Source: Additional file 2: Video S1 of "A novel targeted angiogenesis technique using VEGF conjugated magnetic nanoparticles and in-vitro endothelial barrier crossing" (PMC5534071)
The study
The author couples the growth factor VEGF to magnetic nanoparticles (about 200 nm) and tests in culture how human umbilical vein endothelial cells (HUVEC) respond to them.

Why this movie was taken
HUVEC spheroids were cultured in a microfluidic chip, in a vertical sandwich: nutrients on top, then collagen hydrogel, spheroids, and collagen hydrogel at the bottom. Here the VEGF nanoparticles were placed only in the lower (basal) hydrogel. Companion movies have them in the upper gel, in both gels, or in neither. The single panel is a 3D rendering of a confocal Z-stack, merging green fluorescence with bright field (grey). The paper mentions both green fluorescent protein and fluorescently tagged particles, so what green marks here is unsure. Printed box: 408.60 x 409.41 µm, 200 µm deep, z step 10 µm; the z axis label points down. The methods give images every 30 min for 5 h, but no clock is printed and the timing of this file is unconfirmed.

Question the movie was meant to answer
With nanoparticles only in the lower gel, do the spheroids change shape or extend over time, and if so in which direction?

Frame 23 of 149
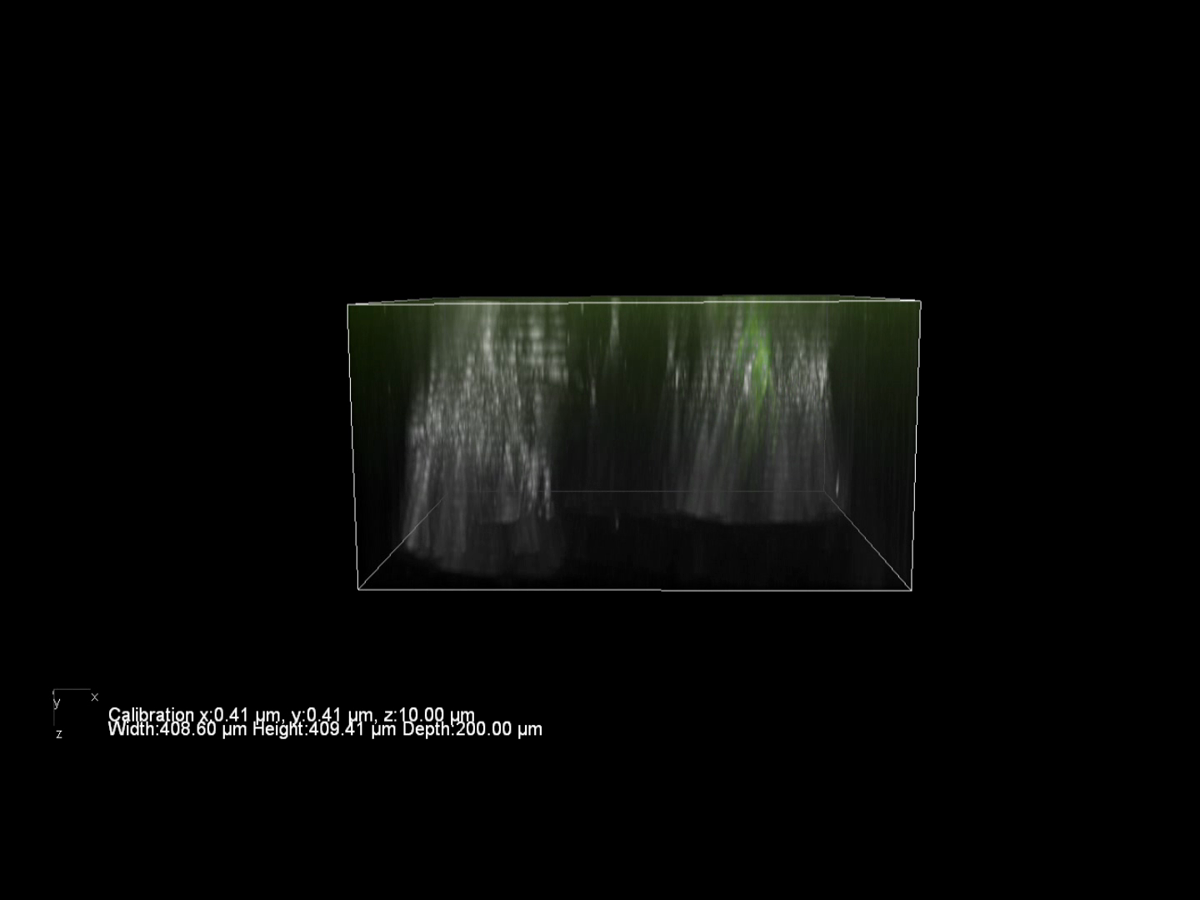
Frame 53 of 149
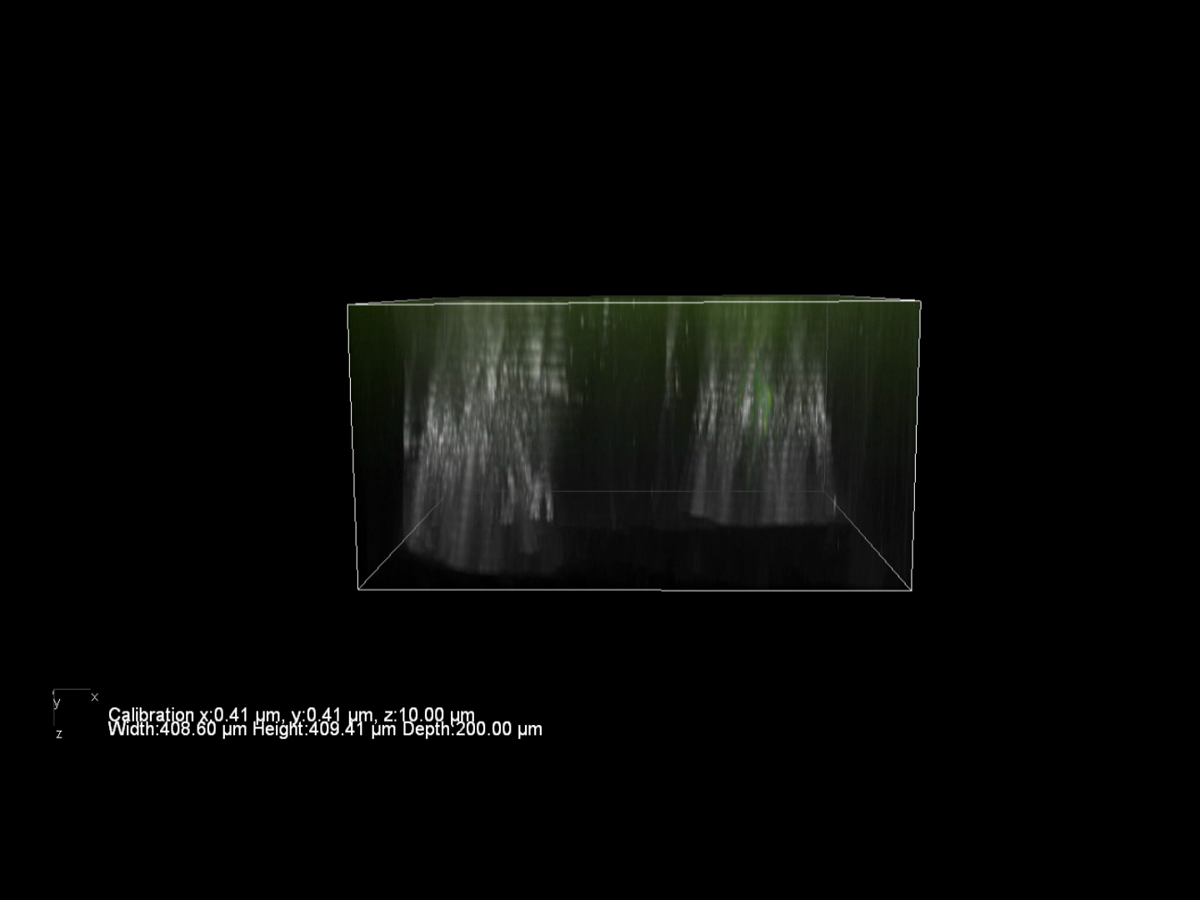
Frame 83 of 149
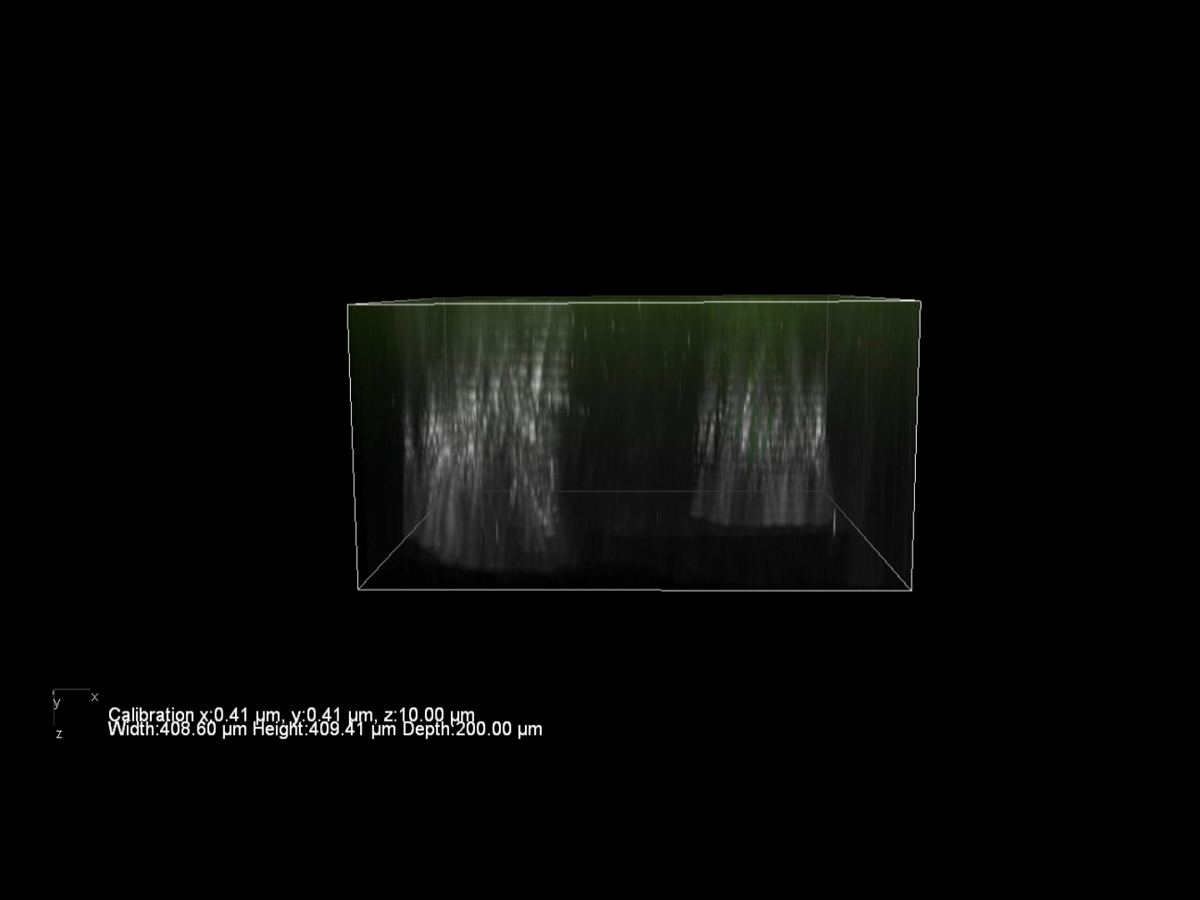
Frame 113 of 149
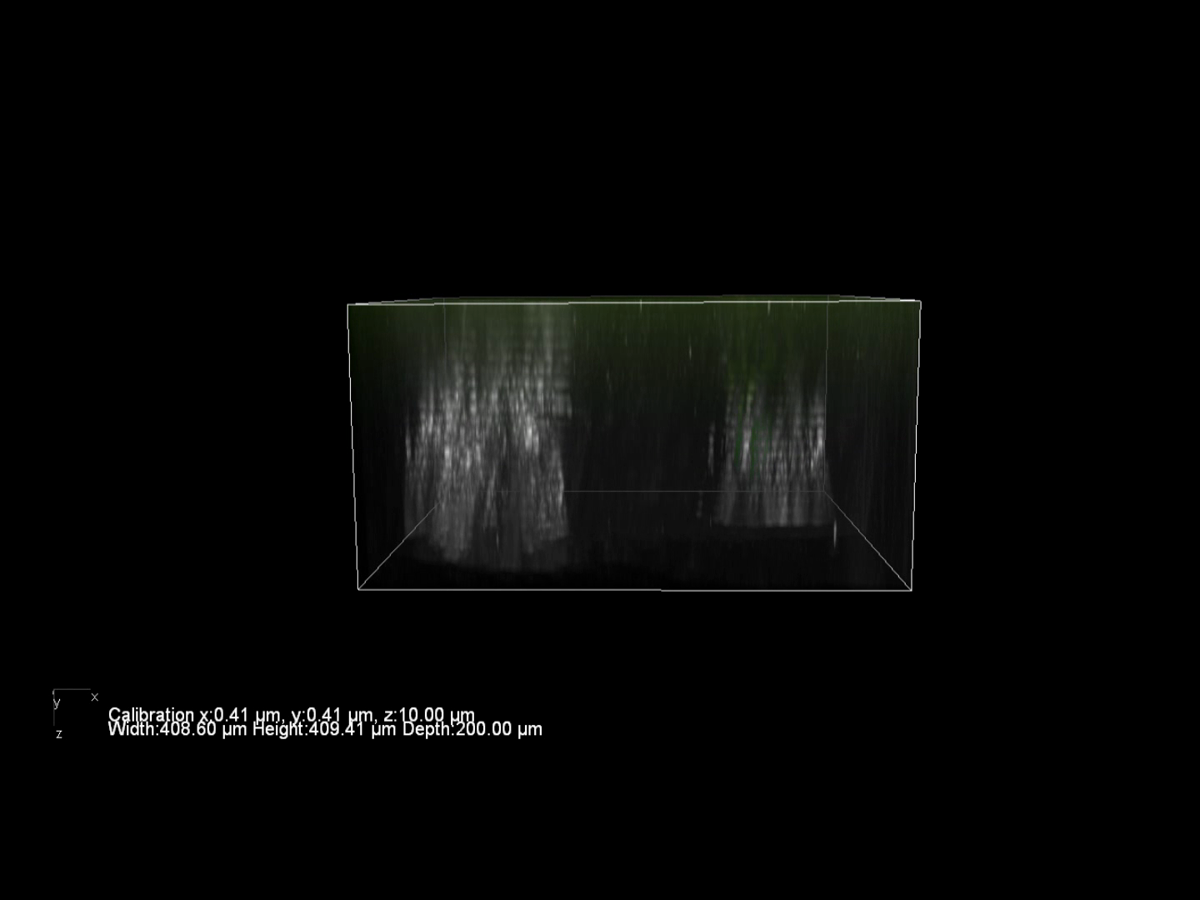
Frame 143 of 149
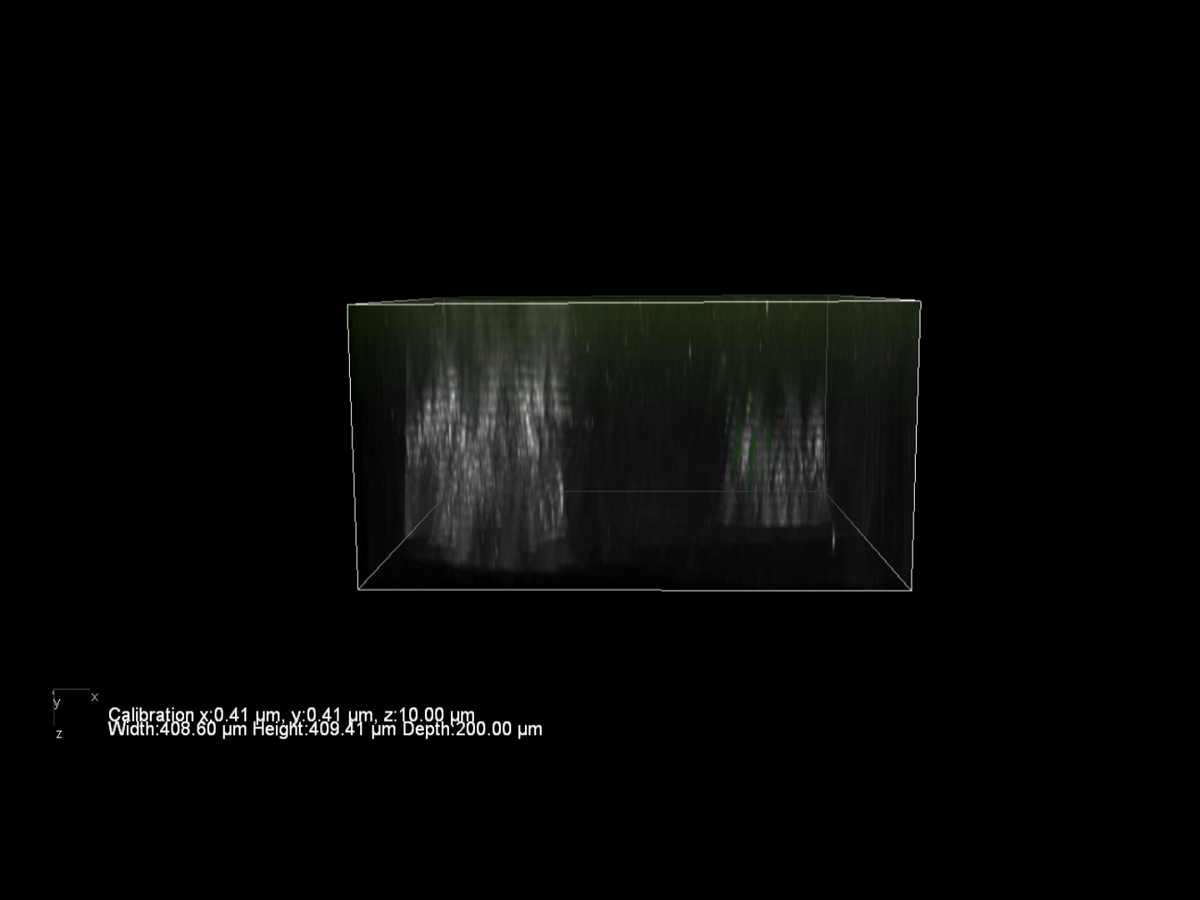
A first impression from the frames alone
The spheroid loses its facing margin in two separate strips. Seen: a dark gap opens behind a marginal strip, which fades and is gone by frame 83. A second strip separates around frames 98-113, breaks into fragments by frames 118-130 and is gone by 143. The bright interior strand barely moves sideways, and the front of the base stays where it was, so a simple sideways shift or uniform contraction fits poorly. Inference: groups of cells may detach at weak planes, with delamination, death or contraction-driven tearing as candidates. With one movie and only about eleven distinct stacks, the apparent two-step pattern may come from sparse sampling.

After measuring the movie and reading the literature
A vessel-cell clump fades at one edge
In one of six clumps of vessel-lining cells seen in four movies, the bright edge facing the neighbouring clump disappears band by band over about five hours, but the bands fade in place and the movie cannot tell whether cells broke off, died or only lost optical contrast.

The tests that would decide the cause cannot be run: there are no XY sections, no cell or live/dead labels and no repeats of this condition. What follows concerns one of six spheroids in four movies.

In this side-on movie, with eleven distinct stacks, the right-hand spheroid loses bright-field signal along the edge facing its neighbour. The outer strip fades to background by about frame 90. A second strip falls from 91 to 16 grey levels between frames 60 and 147. Interior strands keep their sideways position from frame 45. The neighbour keeps its textured area, and its facing margin keeps 98-100% of peak brightness. Small particles in the darkened gap remain bright. Simple lamp dimming or a moving shadow therefore does not explain the loss.

The reader's two strips are partly right. Loss is banded in space, and the gap behind strip 2 darkens faster than the strip and the inner edge, from 0.44 to 0.12 of the strip by frame 105. For the timing, a two-step edge beats a straight line at two of four brightness thresholds and loses mildly at the other two, with step times that depend on threshold. Two discrete events are thus neither shown nor excluded.

Other parts do not hold. The outer strip is already separate at frame 30 and lags in depth, so it may be a neighbouring clump or a piece left behind. Strip 2 stays at the same x and descends with the spheroid until frame 105, so no piece is seen moving away. The far margin fades too and the interior dims partly. Depth motion is uneven, about 118 px for this spheroid against 72 px for debris and 60 px for the neighbour, with weak early matches. The columns are largely vertical blur of 10 um steps, so optics may contribute.

My reading is that marginal bands fade in place, cause unknown (0.55). Detachment (0.15) and a purely optical cause (0.20) stay open.

None of the four spheroids in the other movies shows progressive loss; the particle-free one is steady. Views differ, and with one affected spheroid no effect of particles or of the neighbour can be claimed. The paper reports only downward sprouting, and its figures show no such time course. The nearest opened work is peripheral compaction in tumour spheroids and detachment from tumour spheres. Low interest without the raw sections.

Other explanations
1. Cell groups detach at weak planes. For: deepening gap, banded loss, two-step fits at 2 of 4 thresholds, strip 1 lagging. Against: strip 2 stays in place and no displaced piece is seen; strip 1 already separate at frame 30. 0.15.

2. Entirely optical or rendering (depth motion, bright-field change, display threshold). For: columnar blur from 10 um steps, uneven descent, partial interior dimming. Against: neighbour's facing margin keeps 98-100%, gap particles stay bright (x 640: 62 to 71; x 690 late: 14 to 31). 0.20.

3. Contraction or compaction. For: outline narrows, spheroid descends more than debris. Against: interior strands do not converge sideways. 0.05.

4. Strips leave the volume. Against: strip 2 is at mid-depth (y about 450) when it fades and the base front stays near y 525. Motion along the line of sight is not measurable. 0.05.

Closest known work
Nearest opened: PMC13768457 (passages): z-stack time-lapse of MDA-MB-231 spheroids; peripheral aggregates compact before invasion (9 of 29 spheroids), landmarks move inward. Same: edge reorganisation. Different: tumour cells, compaction rather than fading in place.

PMC8616115 (passages): tumour cells detach from spheres in Matrigel, more with latrunculin B. Same: detachment from the edge. Different: cancer cells, no strips.

PMC5534071 (source, opened): same movie, reports downward sprouting only.

PMC6946139 (seen in search only): endothelial protrusions grow and retract.

Left as new: only the description of banded edge fading in one HUVEC spheroid. Six searches found no such report.

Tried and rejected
- My first-draft claims that loss is near-continuous and that the gap contrast stays similar: not upheld by a check, and withdrawn.
- Global dimming or bleaching as sole cause: debris, gap particles and neighbour keep contrast.
- Sideways drift: debris moves left about 15 px while the left margin retreats right.
- A shadow sweeping in from the left: particles in the dark gap stay bright.
- Uniform multiplicative fading: strip-2 slope falls 0.62 to about 0 while core falls 1.01 to 0.70, so loss is regional; low r in the strip zone late.
- A check crop missed the facing margin; replaced by a check.

